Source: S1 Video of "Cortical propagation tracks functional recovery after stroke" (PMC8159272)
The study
The authors use wide-field calcium imaging of one hemisphere in awake mice pulling a robotic slide with the opposite forelimb, in healthy mice and after a photothrombotic stroke with or without treatment, and analyse activity across the cortex.

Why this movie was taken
It illustrates one training cycle (one pull) of a healthy control mouse. The indicator is genetically encoded; genotype is not given in the main text. Top traces: a, slide status (orange mark: pull completed, reward); b, force; c, calcium averaged over all pixels; dashed horizontal lines are thresholds; d, raster of each pixel's threshold crossing, first circled red, last blue, triangle marking the event. The green vertical line is current time; 0 s is the force threshold crossing. Lower left: calcium image (grey) with black atlas region contours. Lower right: fixed map of activation order, red earliest, blue latest. The caption swaps letters e and f. Frames 0.04 s apart, -0.12 to 1.28 s; 12 x 21 pixels of 180 µm; anatomical orientation not labelled.

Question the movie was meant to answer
How is calcium activity distributed across the imaged cortex, in space and time, around a single pull?

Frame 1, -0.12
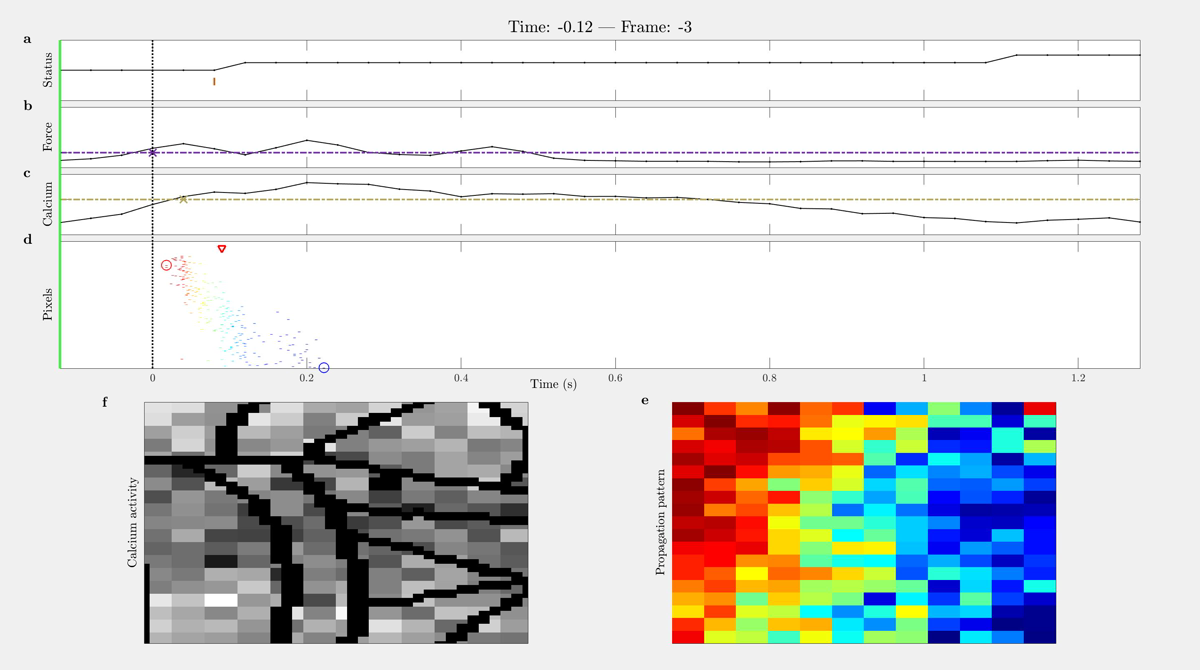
The system is the dorsal cortex of one hemisphere in an awake mouse, opposite the forelimb that pulls the slide. Motor areas drive the limb through descending projections, somatosensory areas receive touch and limb-position signals, and retrosplenial cortex near the midline exchanges signals with both. When neurons fire, calcium enters through voltage-gated channels and brightens the indicator, which was GCaMP6f under the Thy1 promoter, mainly in excitatory neurons, when the same task was described elsewhere (PMC9114305). Each 180 µm pixel therefore pools many cell bodies and much neuropil, and the indicator lags and outlasts the spikes. Orientation is unlabelled, but the contours best fit motor cortex in front of the transverse border, retrosplenial cortex as the broad medial territory and adjoining strip behind it, and limb, trunk and parietal-visual areas as the lateral wedges. The experiment asks whether a pull engages these regions together or in sequence; the raster and order map already summarise the whole event and are not activity at this moment.

At -0.12 s the cortex is in its pre-pull state. Force is below threshold and the slide status has not changed. Mean calcium is also well below its threshold, and medial and lateral areas are on average equally bright, with scattered pixel differences that fit ongoing background activity plus noise.

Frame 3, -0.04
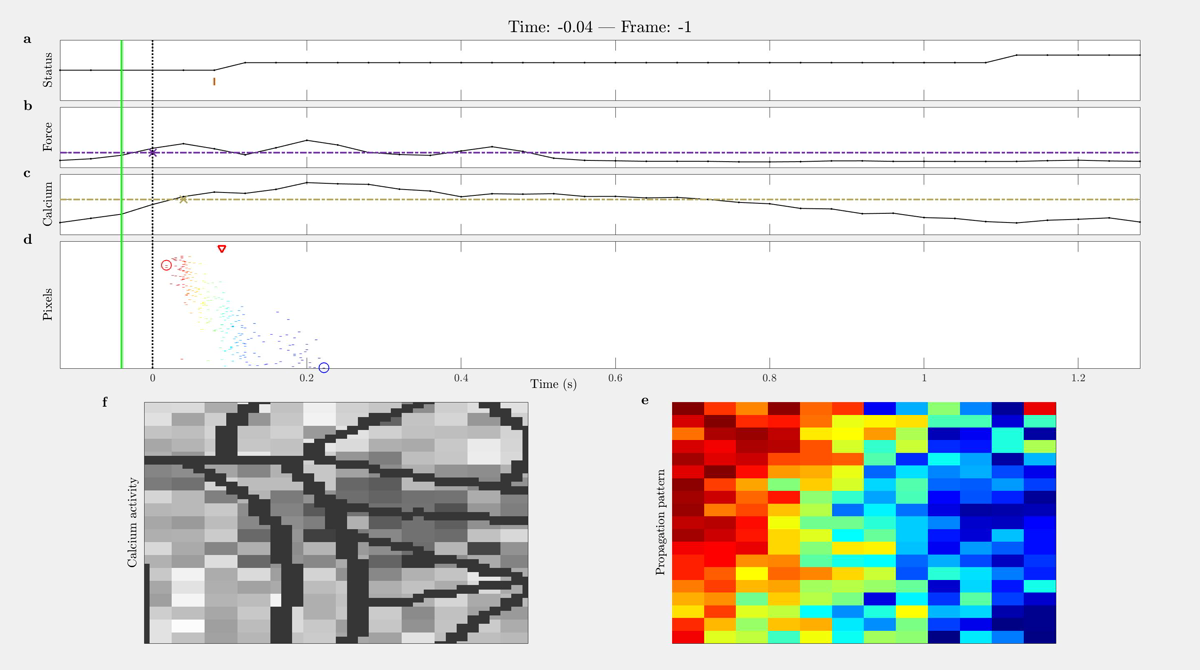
The cortex is moving from its resting state into the pull, although no pixel has yet reached its activation threshold. Force has climbed almost to threshold, so forelimb muscles are already contracting, and mean calcium has risen with it while staying well below its own line. Because the indicator lags spikes, some of the firing behind this rise probably began earlier, but these traces cannot separate motor commands from sensory feedback or a general rise in arousal.

The rise is so far almost uniform. The cluster of darker pixels in the lateral wedges beside the strip was already darker at -0.12 s, so it is not a sign that those areas have been left behind. The medial territory, presumably retrosplenial, is on average only slightly ahead of the lateral areas, having matched them at -0.08 s; such a small lead in one frame could be noise or the earliest recruitment. The display range changes between these early frames, so only contrast within a frame is reliable.

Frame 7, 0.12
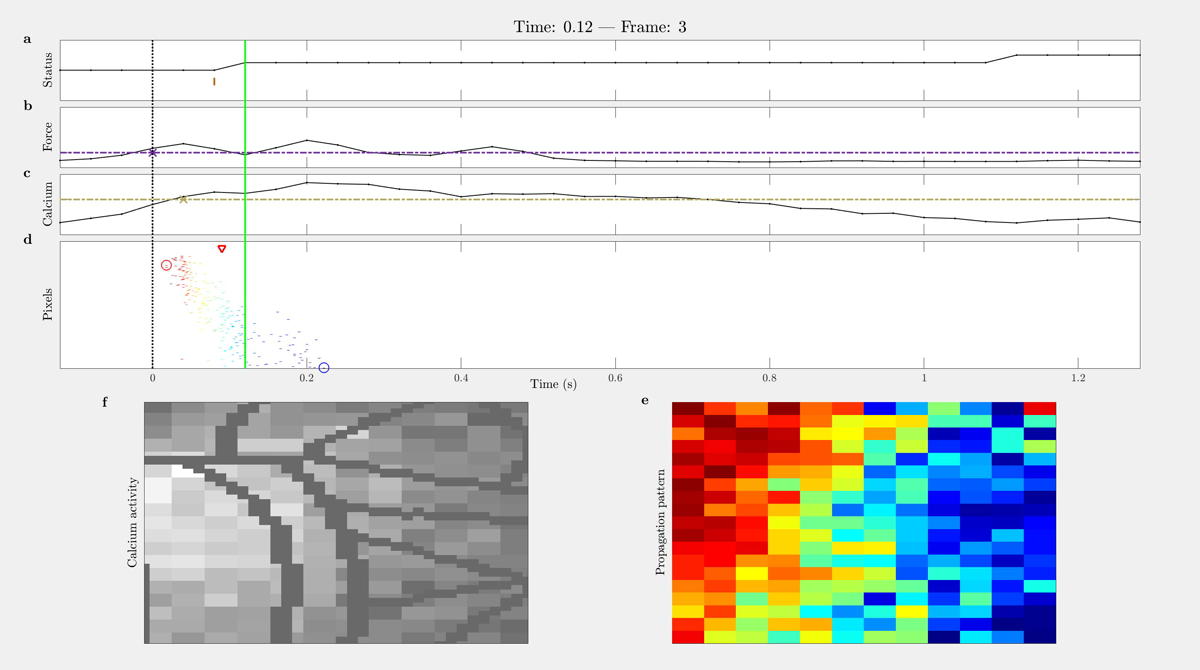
The pull is now recruiting the cortex as an ordered spread that starts near the presumed midline and moves laterally. Force crosses threshold at 0 s, when the medial territory is already slightly ahead, and by 0.08 s that territory stands far above the lateral areas. By 0.12 s the adjoining strip has brightened while the far lateral areas still lag. The raster puts about half the pixels across threshold by pull completion at 0.08 s and most of the rest by 0.12 s. Image and raster run about one 0.04 s sample behind the mean trace, so timing against force is uncertain by that much.

Crossing about 2 mm takes 0.1-0.2 s, slower than direct axonal conduction. Multisynaptic relay or staggered thalamic input could produce this, but a larger medial response would also cross a common threshold earlier.

The brightest territory is most likely retrosplenial, with the medial motor area in front of the transverse border brightening beside it less strongly. Retrosplenial cortex projects to secondary motor cortex (PMC12014379), so its early activity could be movement-related, but it need not carry the limb command. Reward cannot have started this wave, because activation precedes pull completion.

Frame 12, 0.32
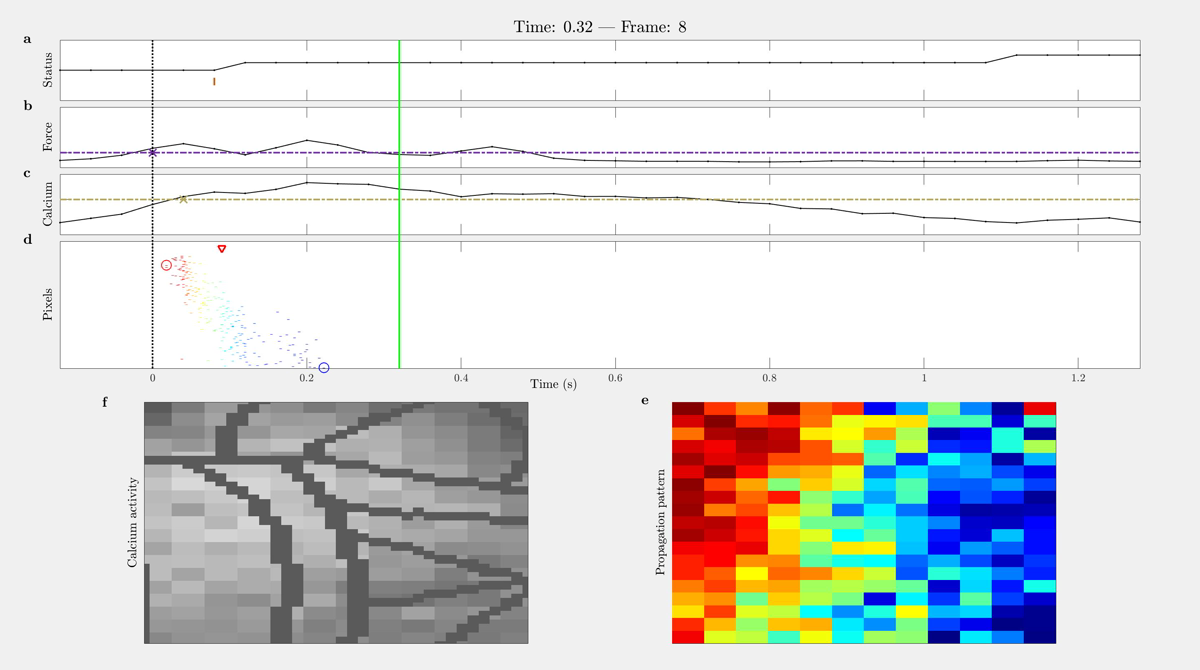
The cortex completes its recruitment in a second, larger rise and then starts to fade. Calcium dips slightly after the first force peak (0.12 s in the mean trace), then climbs to its maximum at 0.20 s, alongside the second force peak, and holds it until about 0.28 s. This second rise adds a roughly similar amount to medial, motor and lateral areas, unlike the medially weighted first one, and the last lateral pixels cross threshold during it, near 0.22 s. By 0.32 s the presumed trunk area beside the strip is almost as bright as the medial territory, so the gradient is shallower.

The limb's second and strongest force peak follows pull completion. In this task the largest force normally comes after the retraction ends (PMC9114305), probably as the mouse keeps pulling. Renewed motor drive and limb feedback could therefore explain the second rise. In the published task milk comes about 0.5 s after a completed pull, so anticipation is a more likely contributor here than the reward itself.

Measured against their own peaks, medial and lateral areas reach half their rise within about 0.03 s of each other, so unequal response size probably accounts for much of the 0.2 s spread in threshold crossing.

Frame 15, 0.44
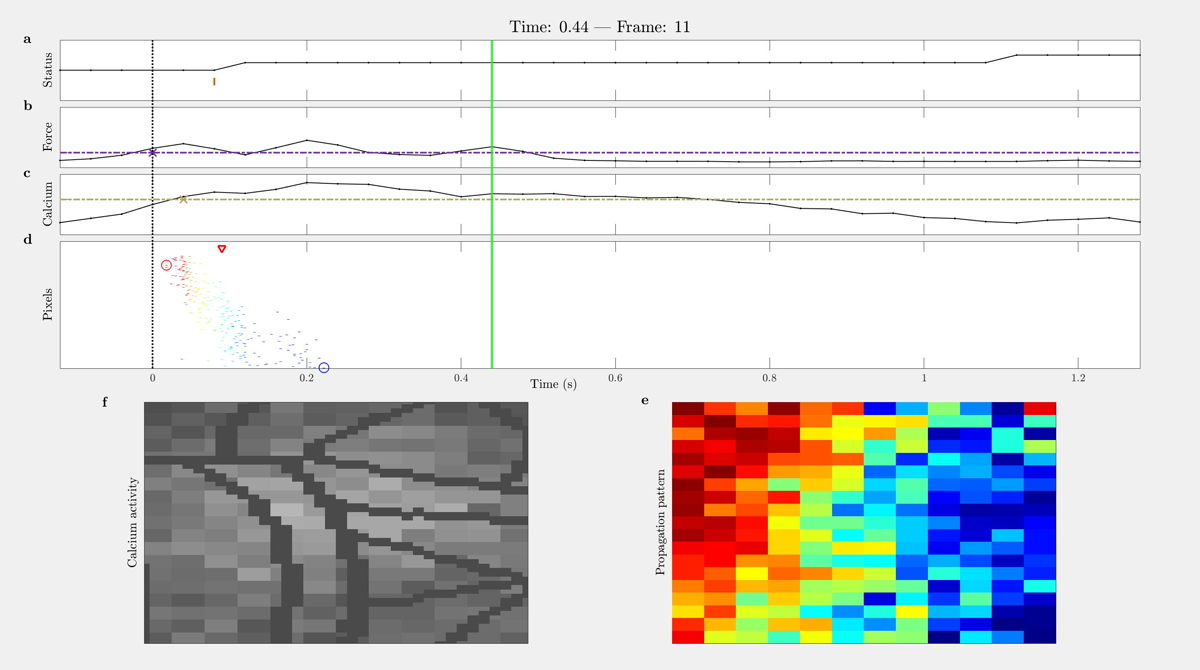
The cortex is now deactivating in roughly the order it was recruited. The medial territory, which led the spread, loses its advantage first: by 0.40 s the adjoining strip and the presumed trunk and parietal areas are brighter. At 0.44 s the medial territory keeps only about half of its peak response and the medial motor area in front of it about a third, while the trunk and parietal areas keep more than four-fifths. This image corresponds to the dip at 0.40 s in the mean trace, when mean calcium falls almost to its threshold before levelling off with a slight upturn.

Medial firing probably dropped sharply, because losing half the signal in about 0.2 s is not much slower than the indicator alone (half-decay 0.14 s in one Thy1-GCaMP6f line, PMC4177405). Faster loss from a larger response also means that areas do not share one time course scaled up or down, so response size cannot explain the whole pattern. Blood-volume changes near midline vessels could add to the dimming.

The limb produces a third, smaller force peak at 0.44 s. Limb feedback or continued motor drive may be sustaining the lateral areas.

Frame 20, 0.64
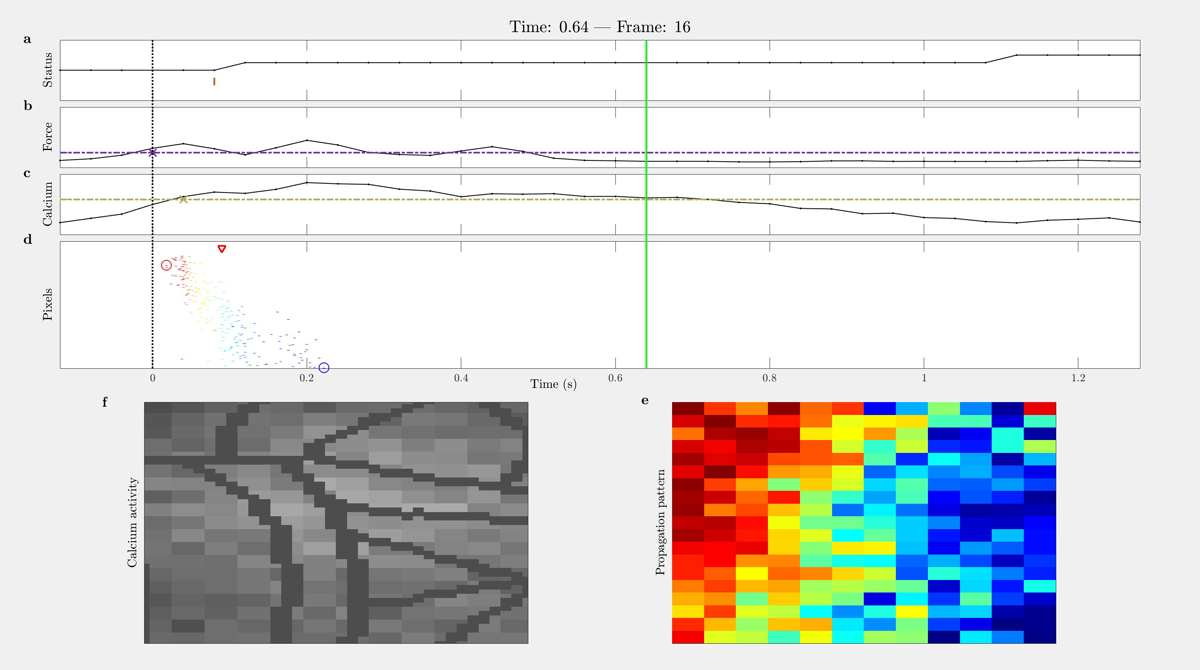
The cortex stays in a sustained, regionally uneven state while the limb relaxes. Nearly all areas brighten slightly together at 0.48-0.56 s, just after the third force peak, with no new medial-to-lateral sequence. Force drops below threshold just before 0.5 s and is near baseline by 0.56 s, yet mean calcium falls only slowly and at 0.64 s is just above its line.

The presumed trunk and parietal areas beside the strip form the sustained focus, still at about four-fifths of their peak response, while the medial territory holds only about half. The medial rebound at 0.48-0.56 s was part of the general rise, so earlier medial deactivation still holds; at 0.64 s the medial territory has fallen below the average of the parietal-visual areas.

A plateau of about 0.2 s outlasts a single indicator half-decay, which suggests continued firing laterally. Limb feedback, postural adjustment or licking could drive it; none is measured here. In the published version of this task milk arrives about 0.5 s after the pull (PMC9114305), which would fall near 0.58 s, so reward-related input may contribute late in this interval but cannot have started the plateau.

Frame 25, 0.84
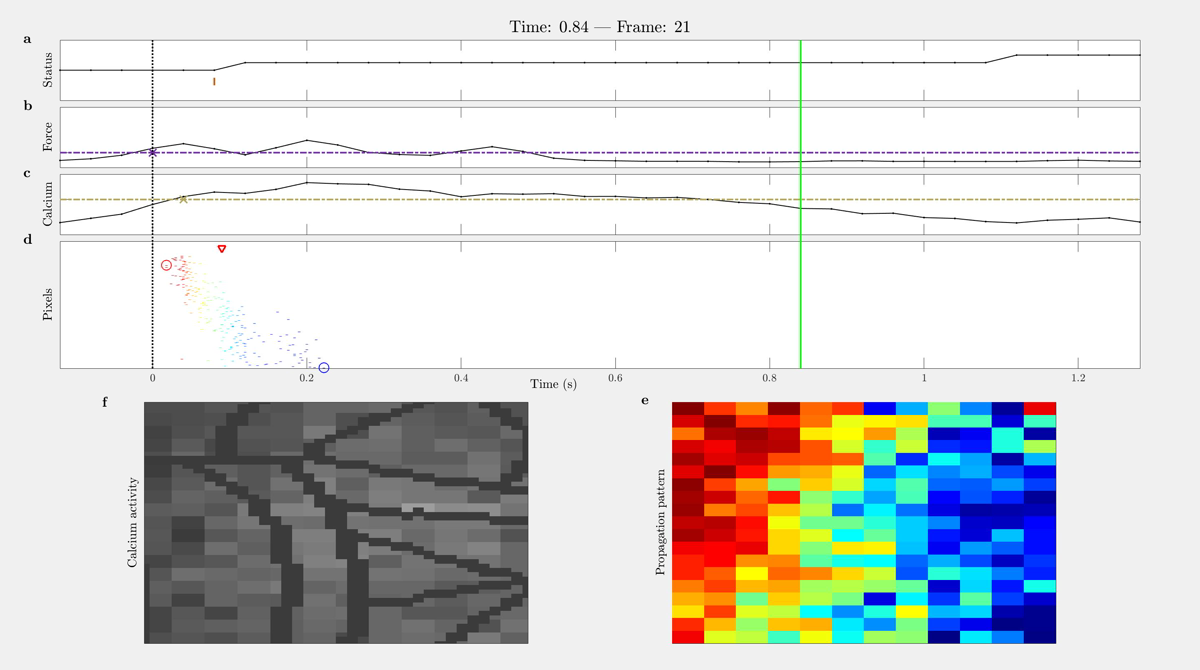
The cortex now leaves its sustained state and disengages from the pull while the limb rests. Mean calcium hovers at its line until about 0.7 s, then falls steadily below it through 0.84 s, although force stays flat near baseline and slide status does not change. Neither a new limb effort nor a slide transition therefore marks this drop. Because the fall steepens more than 0.2 s after force subsided, firing that outlasted the effort has probably waned, with calcium extrusion and indicator unbinding stretching the decline.

The loss is graded from the midline outward. The medial territory lies below the parietal-visual areas in every frame from 0.68 to 0.84 s, and their difference grows. The medial motor area fell below half of its peak response by about 0.42 s and the medial territory by about 0.62 s; the adjoining strip reaches that level near 0.84 s, while the presumed trunk and parietal areas are still above it. Deactivation thus roughly follows the order of recruitment, but over about half a second rather than 0.2 s. Briefer medial firing is the simplest reading, though blood-volume changes could contribute, and the raster marks only activation.

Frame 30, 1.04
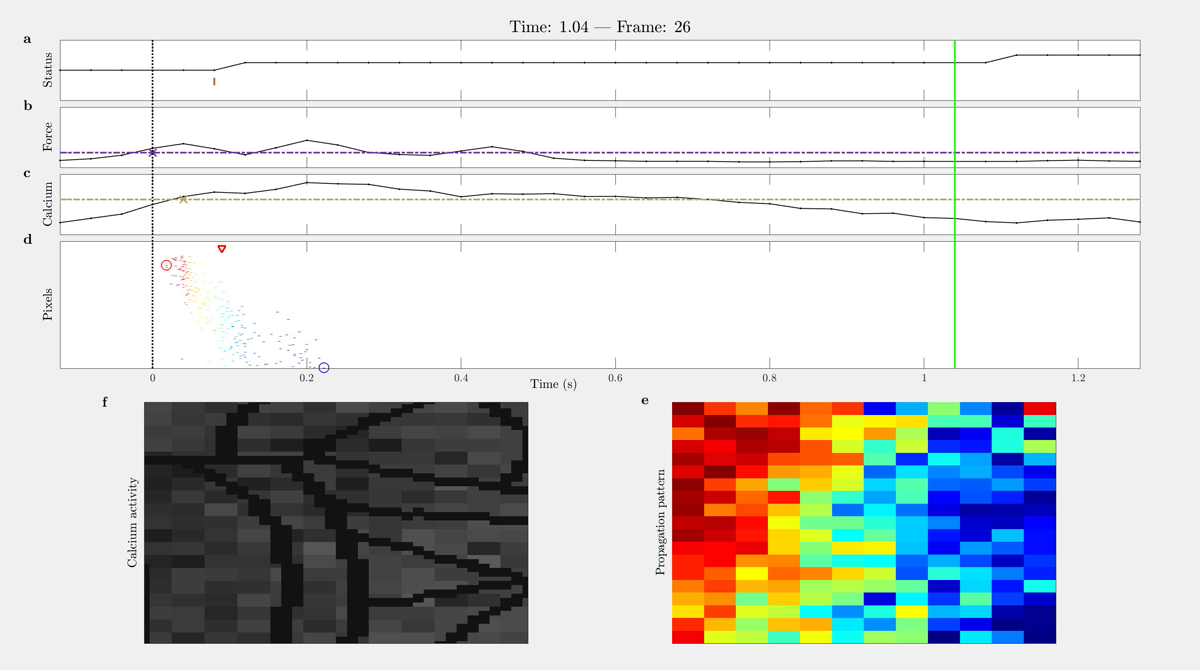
The cortex has now almost finished recovering from the pull, as the lateral areas that held out longest give way. The presumed trunk area falls most, from well above the field average at 0.84 s to the same low level as motor cortex by 1.04 s, and the parietal area beside it also falls steeply. Mean calcium keeps falling in small steps and by 1.04 s is back near its level just before the pull, while force stays at baseline and slide status does not change. With little evident drive left, neurons are probably returning to background firing as pumps and exchangers clear calcium from the cytosol. A delayed rise in local blood flow could exaggerate this late fall: uncorrected wide-field calcium signals in awake mice can dip below baseline as the blood response peaks (PMC5003860).

The medial territory remains dimmer than the parietal-visual areas in every frame, by a fairly steady amount. No such difference was present before the pull, so a fixed baseline difference is a weak explanation. Slower lateral recovery, medial suppression or stronger blood absorption near the midline would each produce it.

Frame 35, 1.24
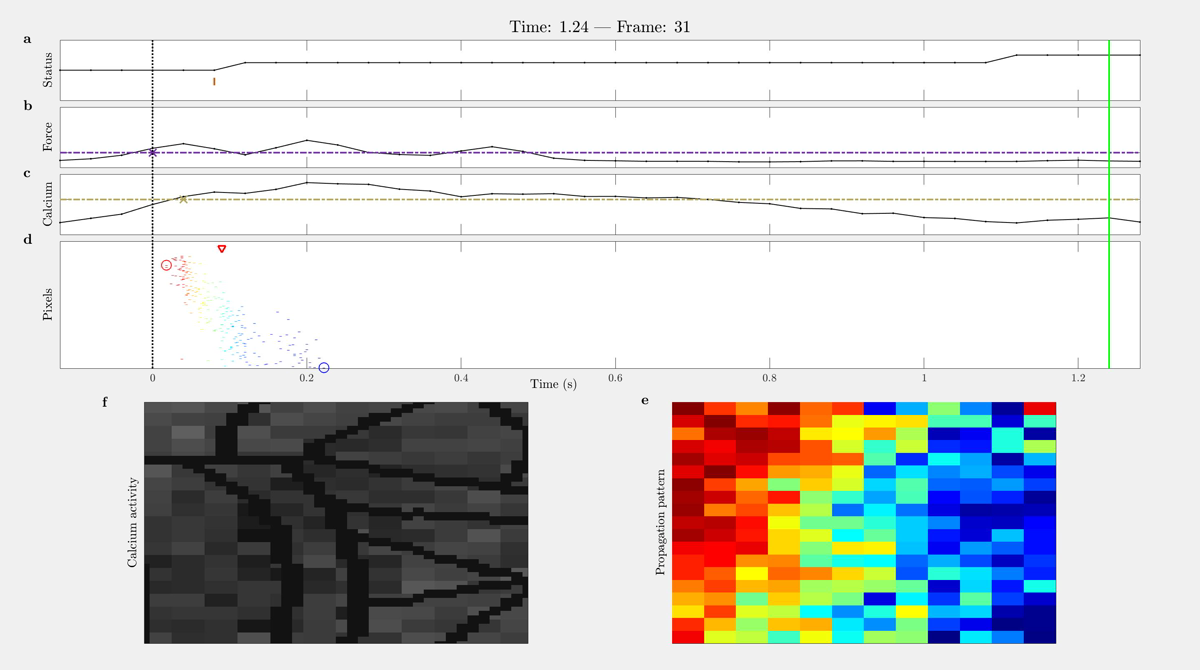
The cortex reaches its pre-pull level overall and then sits at a low, fluctuating level. Mean calcium bottoms out at 1.12 s, close to where it began at -0.12 s, so calcium clearance and the fall in firing have together undone the pull response within about 1.1 s. The mean hides a spatial imbalance: at 1.12 and 1.16 s the medial territory, presumably retrosplenial, is the darkest area and slightly below its own pre-pull level, while the parietal areas remain slightly above theirs. Medial suppression, lingering lateral activity or greater blood absorption near the midline could each produce this.

The slide status steps between 1.08 and 1.12 s, about a second after the step at pull completion, opening the next task phase. Calcium then creeps up, and the medial territory brightens most, so that by 1.24 s its deficit is roughly halved. Slide movement or passive limb displacement could excite the cortex, but the rise is tiny, far below threshold and strongest away from the presumed limb areas. Recovery of the medial dip or background fluctuation explains it equally well. Force stays essentially flat.

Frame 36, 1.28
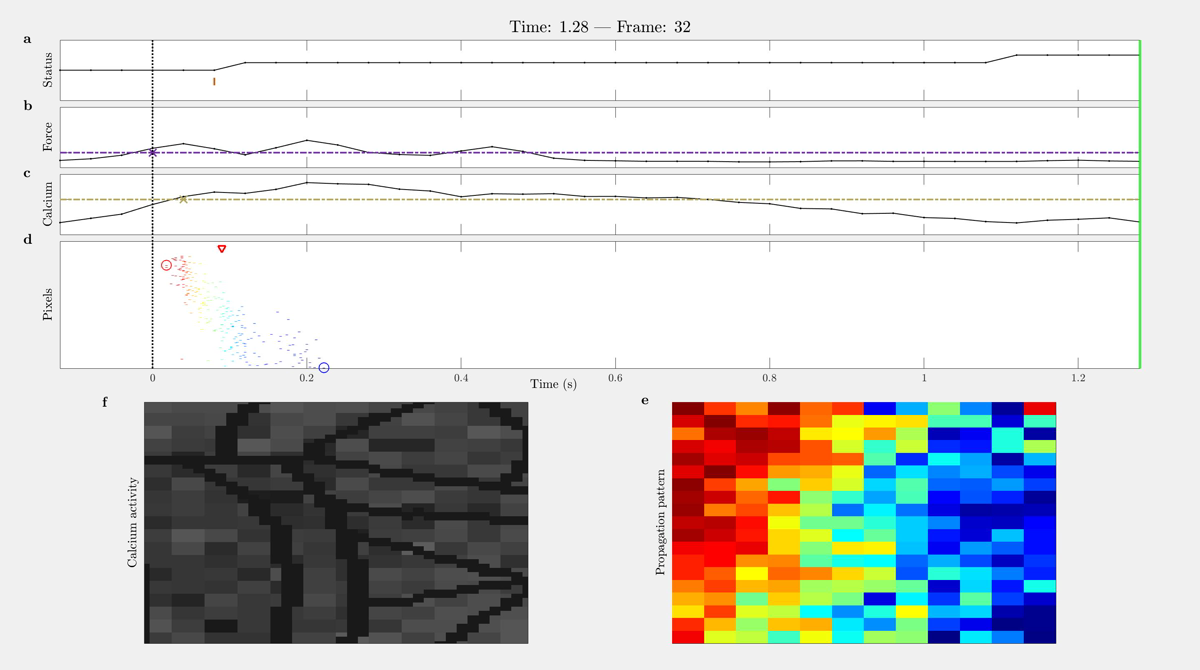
The cortex ends the cycle at rest: mean calcium slips back to about its pre-pull level at 1.28 s, force stays at baseline and slide status holds. The small rise after the slide step therefore did not build into a new response. Because the image runs one sample behind the trace, it still shows the end of that rise rather than the final dip. Bright pixels have changed places since 1.24 s. The medial territory remains slightly darker than the parietal-visual areas, but by only about half as much as at 1.16 s, so the imbalance looks temporary.

Over the whole pull, recruitment and deactivation both run from the midline outward, the first within about 0.2 s and the second over about half a second. The activation map grades from medial to lateral across the contours, including the transverse border, with only a slight front-to-back trend. This suggests that neighbouring areas were recruited as a continuum, probably by shared thalamic input and intracortical connections. A few isolated out-of-order pixels probably reflect noise crossing threshold. Because larger responses cross a common threshold sooner, one pull cannot separate travelling activity from staggered inputs or response size.

